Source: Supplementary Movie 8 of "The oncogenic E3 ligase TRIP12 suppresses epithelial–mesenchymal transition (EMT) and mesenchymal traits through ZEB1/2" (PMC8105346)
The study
The authors deplete TRIP12 with shRNA in MCF10A cells, a human breast epithelial line, put TRIP12 back from a second vector, and test whether its level affects epithelial or mesenchymal traits, including how cells move.

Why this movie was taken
It is one of four tracked conditions in a wound-healing assay (control or TRIP12 shRNA, each with empty vector or TRIP12 vector). These cells stably carry shTRIP12-2 and the LHCX-TRIP12 vector, so it is the add-back condition. A cell layer in serum-free medium with additives was scratched top to bottom with a 10 µL pipette tip, washed and imaged live at 10X, one image every 0.5 h. Single panel, greyscale transmitted light, no fluorescent marker. Coloured, numbered lines are tracks of single cells, followed by hand frame by frame in MTrackJ (15 cells per condition); colours only tell cells apart. No clock is printed. Scale bar 100 µm.

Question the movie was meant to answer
How do cells with TRIP12 shRNA plus added TRIP12 move after a scratch: in what direction, how fast, and together or singly?

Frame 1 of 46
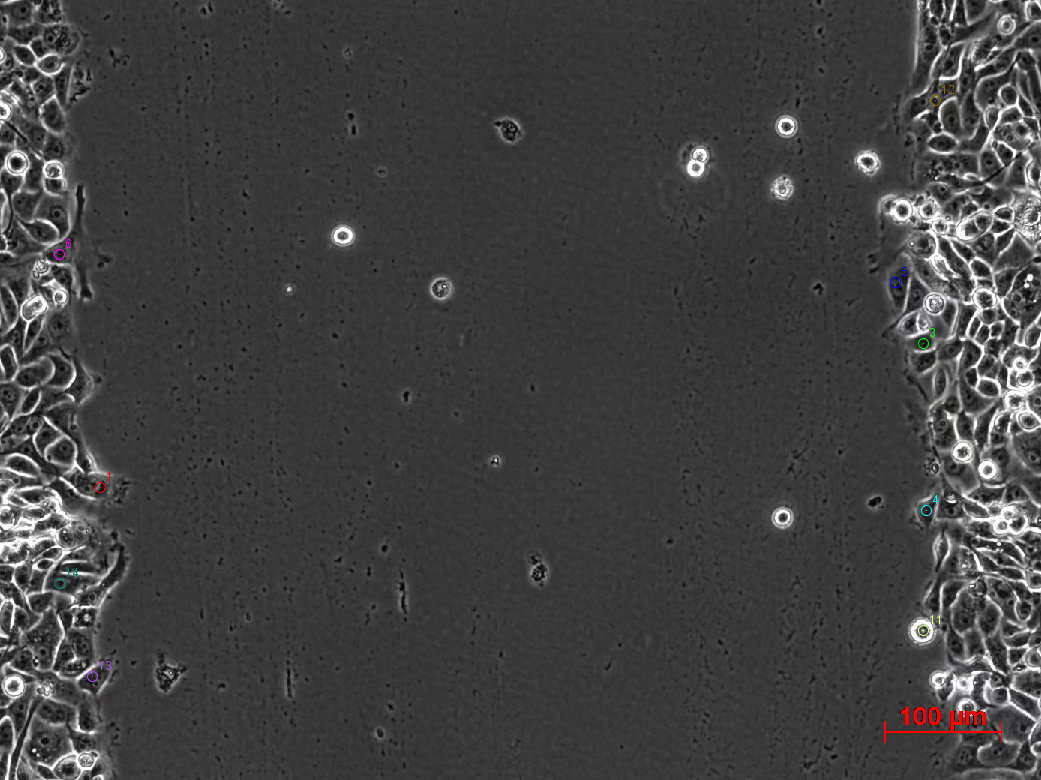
Two facing sheets of MCF10A breast epithelial cells have just lost their neighbours across a strip roughly 700 µm wide and now have free edges. In a confluent sheet, cadherin junctions hold such cells together and contact restrains their movement. From other epithelia, we know that a free edge lets border cells activate Rac, push actin-rich lamellipodia into the gap and pull on new integrin adhesions, while junctions pass that pull to the rows behind. Weaker junctions would favour mesenchymal-like, single-cell escape.

These cells carry TRIP12 shRNA plus a TRIP12 vector, so the experiment asks whether restoring this ubiquitin ligase, which marks proteins often for degradation, restores directed, cohesive movement. Protein level is not visible here, and the comparison needs the other three conditions.

The sheets are still close to their starting state. Cells behind both margins are packed as cobblestones with phase-bright borders, and the edges run nearly straight along the scratch. Some border cells are already flattened or stretched along the edge, and a few, such as cells 1 and 4, protrude slightly, perhaps early spreading. Round, bright cells in the gap are probably detached by the tip; those on the sheets could be loosely attached, dying or mitotic. Tracked cells 3, 4 and 5 sit at or just behind the margin, with no displacement yet.

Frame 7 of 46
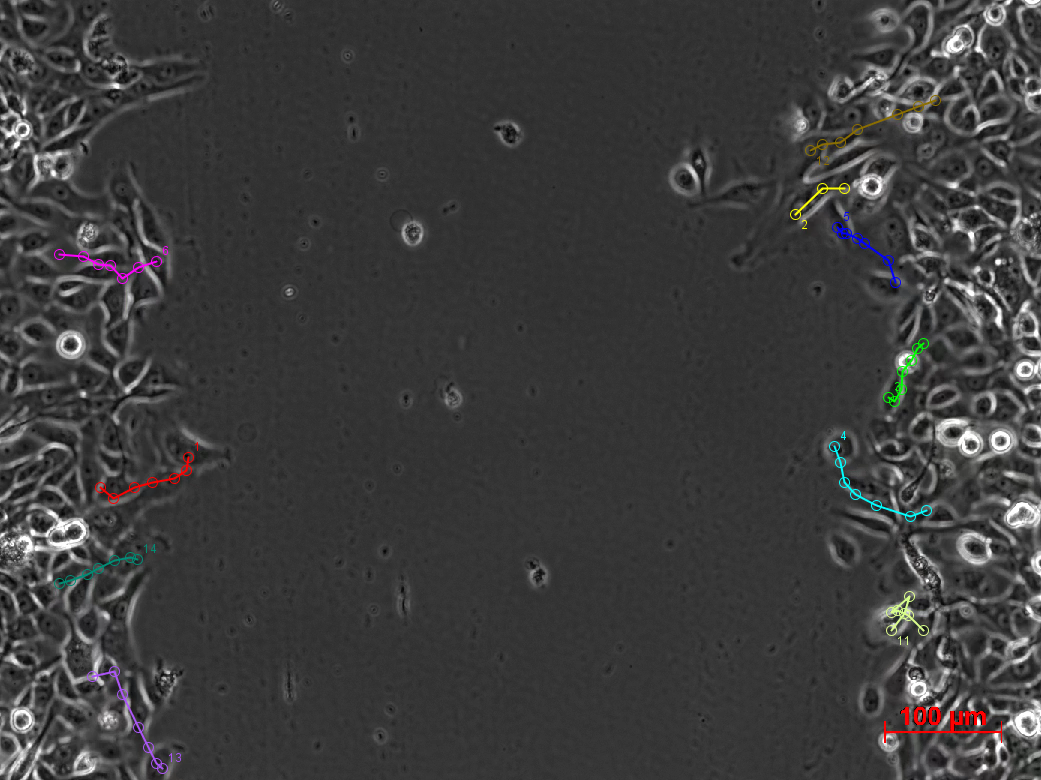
Over these 3 h the border cells have switched from resting neighbours to migrating cells, and both sheets advance unevenly into the free space. Cells 1, 6, 12 and 14 move mainly into the gap, about 70 to 115 µm net, or roughly 25 to 40 µm/h. Long protrusions now form fingers whose bases stay continuous with the sheet, and cells behind flatten and elongate out of the cobblestone pattern. This fits leaders pulling on followers that retain contacts, with Rac-driven protrusion a probable engine.

Direction is not uniform. Cells 3 and 13 travel largely along the margin, cell 4 heads in and then turns along it, cell 5 stalls after an early advance, and cell 11, initially round, spreads and wanders with little net gain.

Several spindle-shaped cells lie ahead of one sheet, but at least one seems to be a round cell from the gap that settled and spread. So some of the cells I called detached were viable, and not every single cell here has escaped the sheet.

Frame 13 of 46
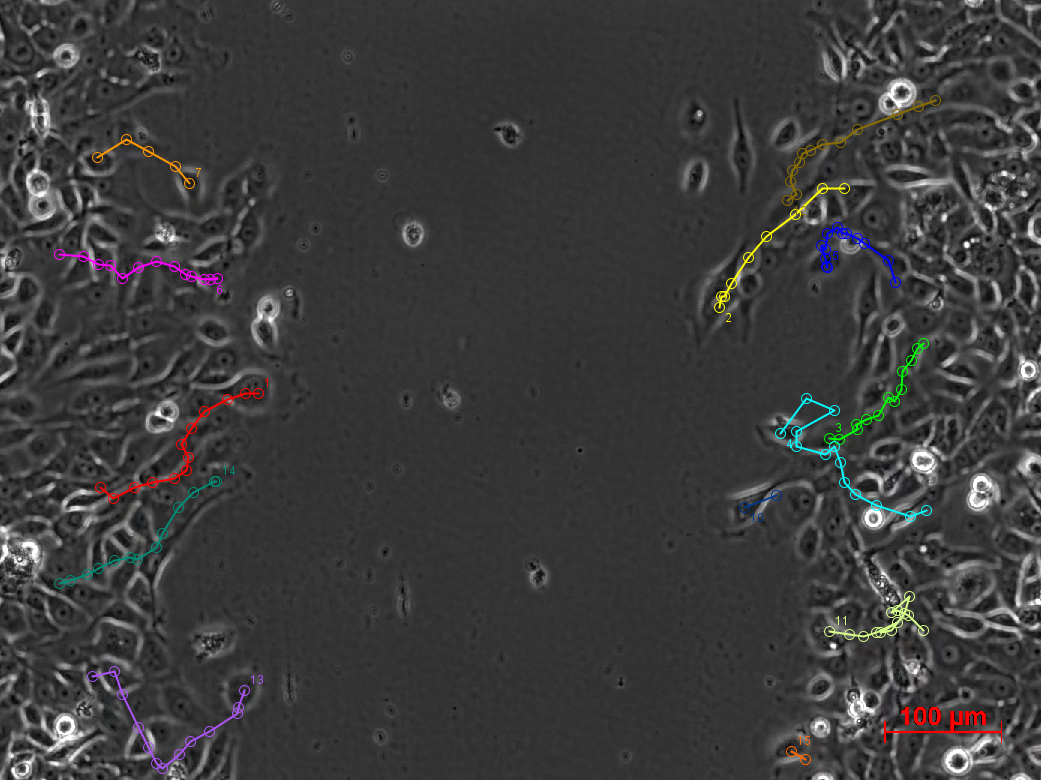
The sheets now coordinate their advance better, and several cells that had drifted along the margin turn into the gap. Cell 13 reverses its course along the edge and heads inward, cell 3 veers obliquely in, and cell 11 stops wandering and gains about 50 µm. Cells 1 and 14 cover roughly 80 to 95 µm in 3 h as broad, connected fronts push forward, fitting protrusions biased toward free space while junctions transmit pull.

Persistence still varies. Cell 2 moves fast and then nearly stops for the last hour, cell 4 advances, backs up and re-enters, cell 12 turns along the margin, and cell 5 lingers. Such reversals probably reflect competing protrusions or tension from neighbours.

Not every lone cell has escaped. The three beyond cell 12 trace back to round cells in the gap that settled and spread, and they gain little ground. Real escape seems to begin in the last half hour, when three compact cells, two still touching, stand out at or just ahead of the front between cells 1 and 6; no rounded cell was there half an hour earlier, so that pair need not be fresh daughters. Behind this stretch of edge, cells do round and become doublets within half an hour, once early and once late in the interval, probably mitosis, so division may add cells behind the edge.

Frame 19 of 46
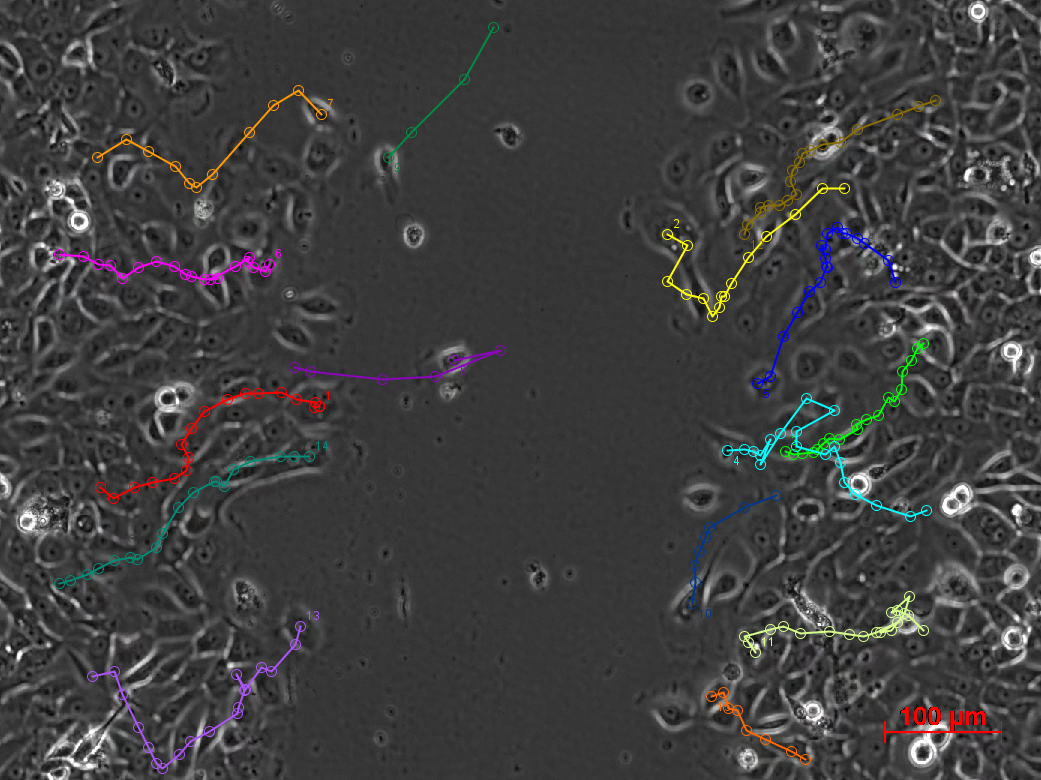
The sheets keep moving cohesively while a few cells break free and travel much faster. Cells 1 and 14 lead connected fronts inward, about 50 and 80 µm in 3 h, and cell 11 gains roughly 65 µm. On the facing sheet, cell 5 ends its lingering and crosses the bay behind cells 2 and 4, which its neighbours also fill. Flattened cells there suggest active crawling more than edge contraction.

The clearest escape is cell 8, one of three compact cells that come loose beside cell 1. It goes about 175 µm into the gap in 2 h, alternately rounded and elongated, then doubles back about 40 µm. The other two stay near the front and spread, so release alone does not set the pace. Which of the three cell 8 was half an hour earlier, and whether it had just divided, cannot be told. Cell 7 also pulls away from its sheet, and another single cell, cell 9, enters from outside the view and covers roughly 140 µm in 1.5 h. Nearby immobile debris argues against simple fluid drift, although rounding means these cells are weakly attached. Losing junctional drag probably allows this speed, and losing neighbours may reduce persistence.

Guidance stays imperfect: cell 10 runs along the margin, and cells 2, 4 and 13 reverse or turn.

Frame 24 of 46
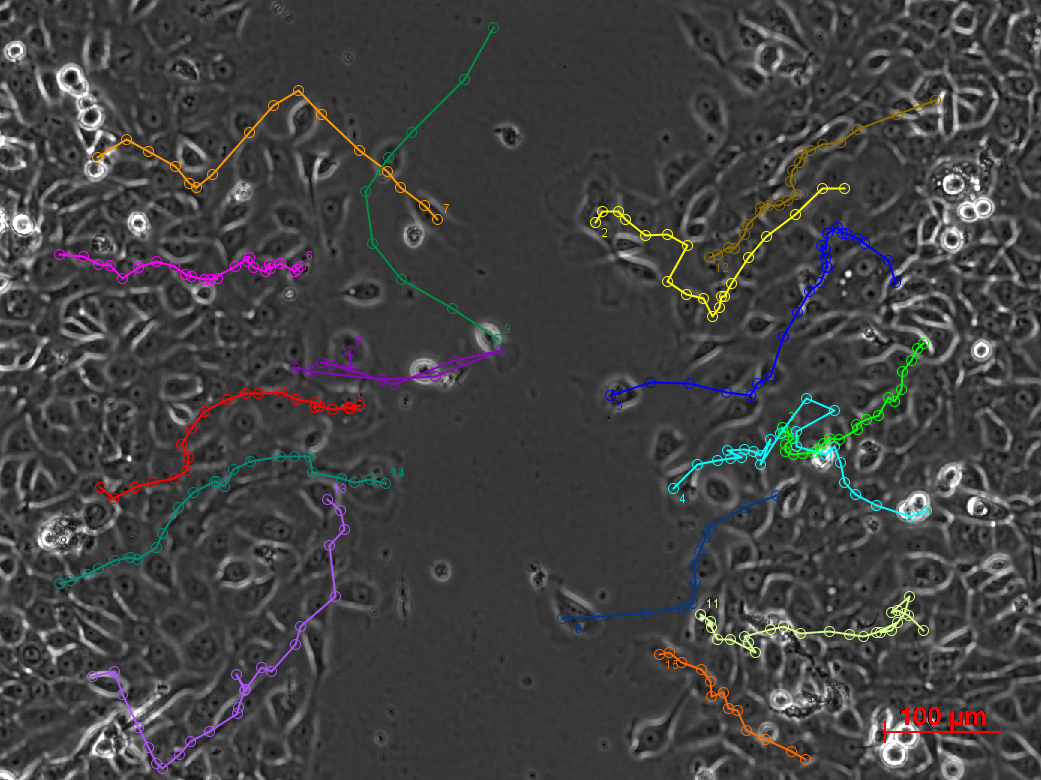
The sheets keep closing in, and more border cells now outrun their neighbours. Cells 5 and 10, slow or edge-following before, turn into the gap and cover about 110 to 125 µm in 2.5 h, ending ahead of the facing front with no clear cell contacts. Releasing junctional and rear adhesions probably lets protrusion outpace drag; before it breaks free, cell 10 trails a long tapered rear toward its neighbour. Cell 7 also crosses about 130 µm singly, and cell 9 arcs roughly 215 µm while often rounded.

Cohesive advance is slower: cells 1 and 6 gain about 25 µm and cell 14 about 70 µm, while the distance between cells 14 and 4 shrinks from about 355 to 245 µm. Escape is reversible, since cell 8 runs back about 115 µm to the margin within 1.5 h, then flattens somewhat and lingers among cells there, perhaps re-engaging neighbours. In the last half hour a rounded cell appears in the gap just beyond that spot, so one of this group may already have left again, and which cell is which becomes uncertain.

Free space still does not dictate every path: cell 13 follows the margin and cell 3 stalls. Bright round pairs deeper in the sheets suggest division, but their outcome is unclear.

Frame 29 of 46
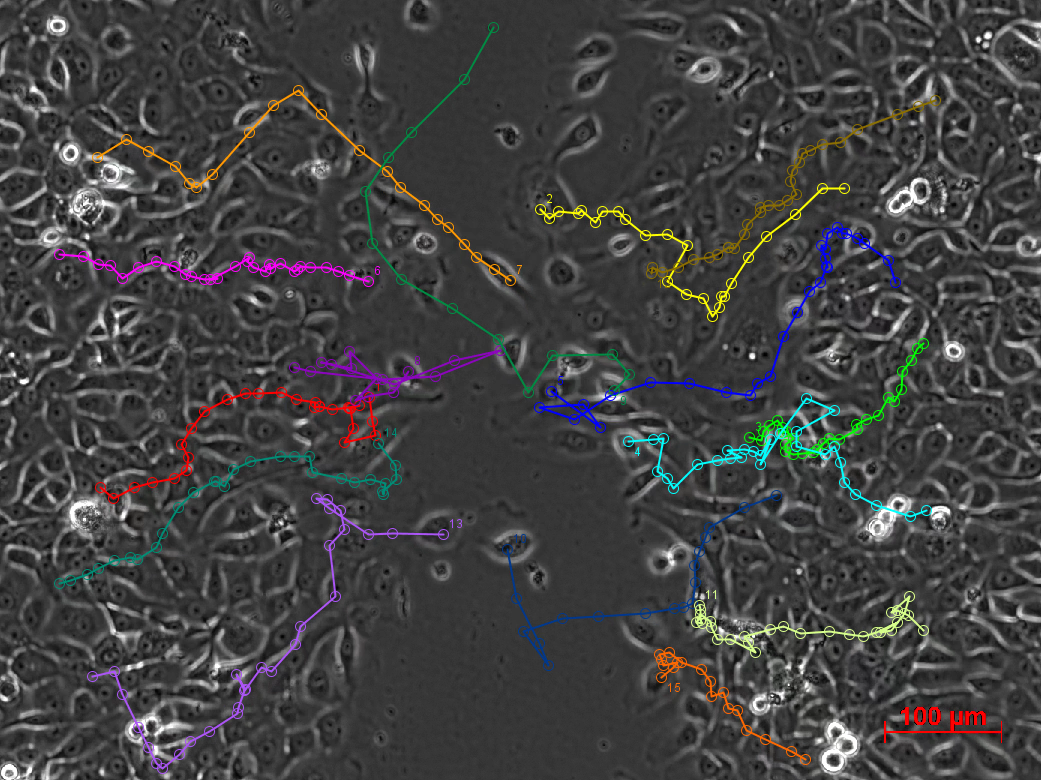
Cells from the two sides are now meeting near mid-gap, and encounters as well as free space probably steer them. Cell 9 crosses the gap, then slows and turns among cells of the facing front. Cell 5 advances about 60 µm, then doubles back and zigzags as cell 9 arrives. Contact inhibition of locomotion, where touching cells retract protrusions and repolarise, would fit, although contact itself is hard to resolve. It cannot explain cell 10, which reverses and then runs along the gap without an obvious partner, so single cells also seem to lose direction spontaneously. Cell 7 is the exception, moving about 80 µm almost straight while elongated.

The sheets still advance cohesively in places: cells 2, 6 and 12 gain about 50 to 60 µm. Elsewhere cells 1 and 14 turn along or back from the front, and cells 11 and 15 mill locally. Cell 13 now leaves the margin, travelling roughly 105 µm inward in about 1.5 h and ending apart from its sheet, so escape continues alongside collective closure.

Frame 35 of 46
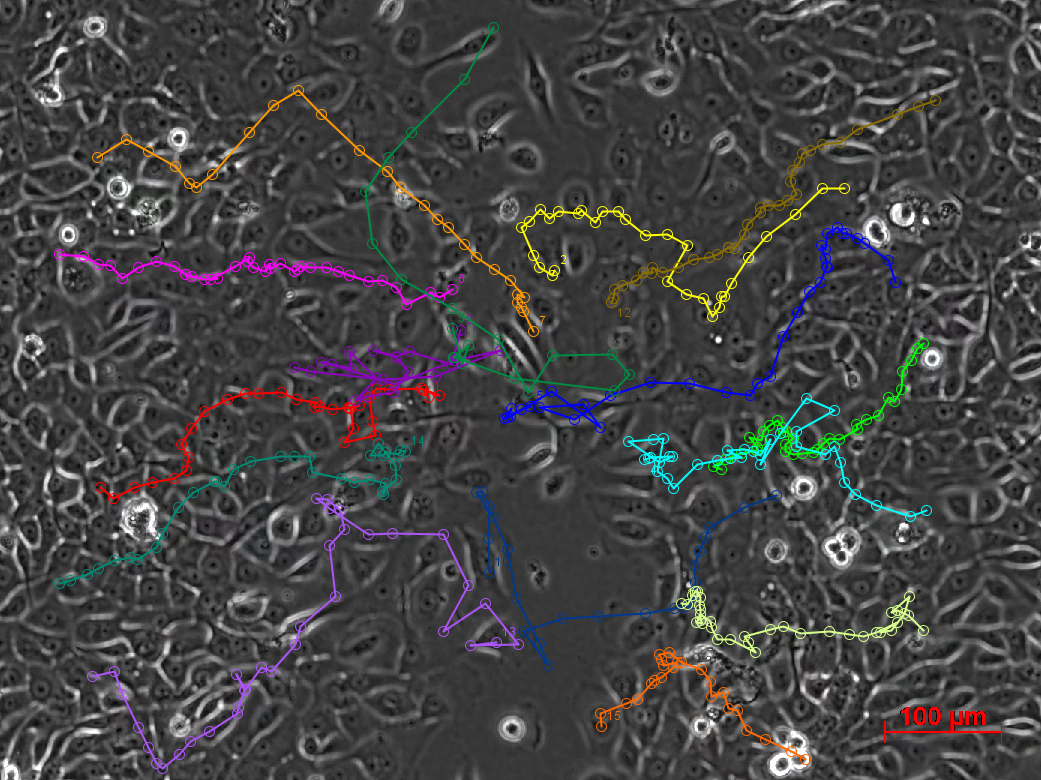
Cells from the two sheets now loosely bridge the middle of the wound, dividing the free space into smaller pockets, and tracked cells reaching this crowded zone mostly slow or turn. Cell 7, the persistent exception earlier, falls to about 50 µm in 3 h and pauses near other spindle-shaped cells. Cell 9 recrosses roughly 140 µm from the facing front, then lingers among cells of the other sheet near cell 8, while cell 5 zigzags locally. This strengthens the case for contact inhibition of locomotion, although junctions between the meeting cells cannot be resolved.

Behind them, cells 1, 6 and 15 still gain about 55 to 70 µm inward, and flattened, connected neighbours fill in around cells 1 and 6. Cells 11 and 14 barely move, and cell 2 turns along the gap and partly back.

Beside the open pocket, cell 10 reverses again and cell 13 zigzags, so free space alone does not sustain direction. Losing neighbours' pull probably leaves their polarity unstable.

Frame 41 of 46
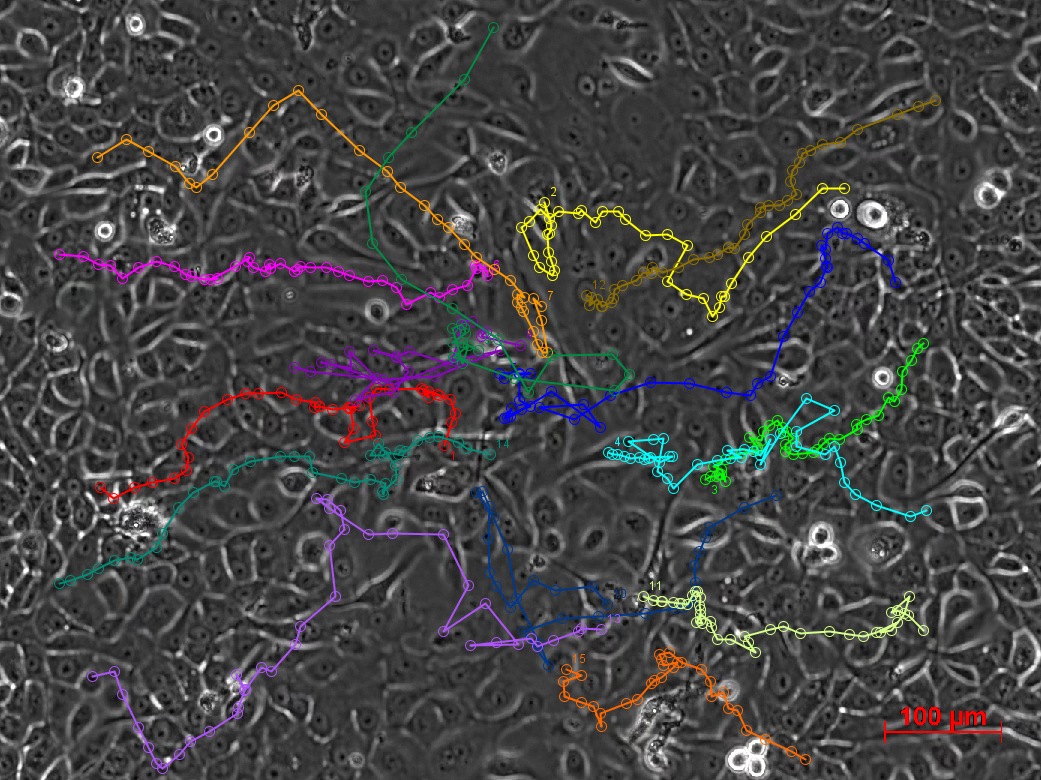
The sheets are now fusing across most of the wound, and the last wide pocket fills from both sides. Cell 14, which had paused, resumes and gains about 75 µm, and cell 11 leads its sheet in by about 35 µm, so their stall was reversible. Cell 13 crosses the pocket almost straight for about 90 µm, and cell 10 turns back toward the sheet it left. Both end near cell 11, so their unstable polarity was not permanent; free space, or a neighbour's signals, may have realigned them.

Where cells had already met, movement is confined: cells 3, 5, 7 and 9 shuttle within tens of micrometres, and cells 1 and 2 turn along the seam. Crowding with contact inhibition probably explains this. Flattened cells now cover much of the seam, but spindle shapes persist and sparse areas remain, so cobblestone packing is not fully restored. Brief rounding near cell 1 and deep in the facing sheet is probably mitosis, which could add cells.

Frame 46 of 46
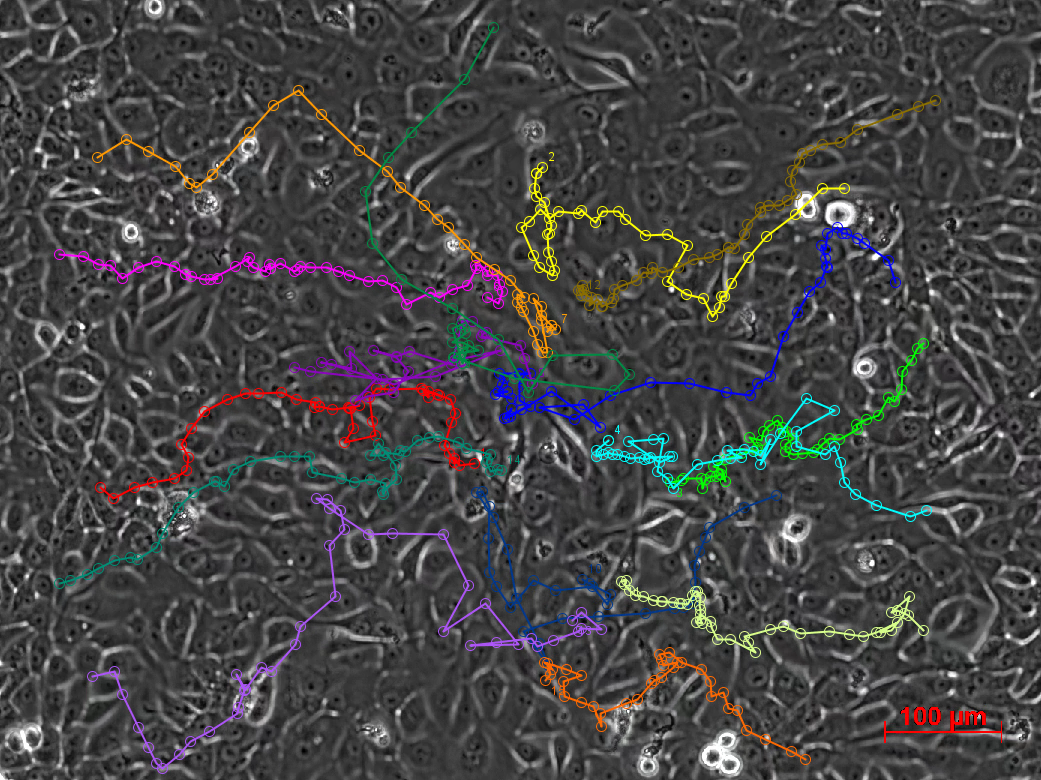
The two sheets have become a nearly continuous layer, and movement is giving way to local rearrangement as free space runs out. Most tracked cells end within about 35 µm of where they were 2.5 h earlier: cells 1 and 3 still gain roughly 30 µm inward and cell 11 about 20 µm, while cells 4, 7, 12, 13 and 14 barely travel and cells 2 and 6 slide along the seam. Even cells 10 and 13, once fast single movers, now shuffle among neighbours. Crowding and contact inhibition probably restrain protrusion, though new junctions cannot be confirmed.

Cells still stretch and align near cells 4, 5 and 14, and large flat cells persist beside cobblestones, so coverage has outpaced repacking.

Over 22.5 h, this add-back population closed the wound mostly by cohesive inward advance, with several faster, less persistent single cells. Whether TRIP12 restored that balance requires the other three conditions.

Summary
A scratched epithelium closes when freed border cells polarise toward open space, crawl, and pull neighbours along through shared junctions. Rac-driven protrusion and cadherin coupling are known from other epithelia and were not measured here. At 0 h, packed MCF10A cells faced a gap of about 700 µm. By 3 h, border cells had flattened and formed connected fingers moving at roughly 25 to 40 µm/h, though some cells followed the margin. By 6 h, several of these had turned inward. From about 6.5 to 14 h, sheets kept advancing while single cells escaped, one covering about 175 µm in 2 h, but such cells often reversed. Cells from the two sides met near mid-gap around 14 h and loosely bridged it by 17 h. The last wide pocket was filling at 20 h. By 22.5 h, a nearly continuous layer had formed and movement had become local, probably through crowding and contact inhibition. Large, flat and elongated cells remained, so packing had not fully recovered.

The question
The movie answers partly. It clearly shows that these add-back cells move mostly inward and collectively. Cells tracked from the start, such as 1, 3, 4, 6, 11, 12 and 14, end about 240 to 385 µm from their origins, or 11 to 17 µm/h net, with connected fronts in frames 7 to 24. Direction is imperfect: cells 3 and 13 first follow the margin (frames 7 to 13). Single cells such as 8, 9 and 10 move faster but less persistently (frames 14 to 35). The matching movies suggest partial restoration. Up to 14 h, net over path length is about 0.6 here, 0.8 to 0.9 in both control-shRNA movies, whose sheets advance together, and about 0.5 with TRIP12 shRNA plus empty vector, where many cells scatter singly. Path speed is about 30 µm/h here, close to the controls, against about 55 without add-back, where only 8 tracks could be measured. This is one movie per condition with hand-picked cells, so it cannot give the escape fraction or a firm test; contacts are hard to resolve and protein level is not shown.

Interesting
First, sheet cells within about 100 µm behind the original edges look larger and flatter within hours, and large flat cells persist to 22.5 h, so spreading may supply much of the new coverage alongside migration and division. I am fairly confident of the flattening, less so of its share, since cells also stream in from outside the view. Segmenting cell areas with a membrane marker, with and without a division blocker, would test it.

Second, the fast escape of cell 8 begins when three compact cells come loose beside cell 1 (frames 13 to 14), and divisions occur behind the same stretch of edge (frames 7 to 8 and 12 to 13). Mitotic rounding may loosen contacts and release daughters, but no lineage links these divisions to cell 8, so this is speculative. A nuclear reporter with labelled E-cadherin, followed at shorter intervals, would show how often escapes follow division.

Third, cell 8 returns along its own outward path (frames 14 to 22), and cell 10 later does so roughly (frames 27 to 37). They might follow matrix they deposited, perhaps laminin-332, which other cultured epithelial cells lay down on the dish (PMC3341393), or simply oscillate in polarity. Confidence is low, because two tracks could overlap by chance. Laminin staining along tracks, laminin depletion and comparison with simulated random walks would distinguish these.

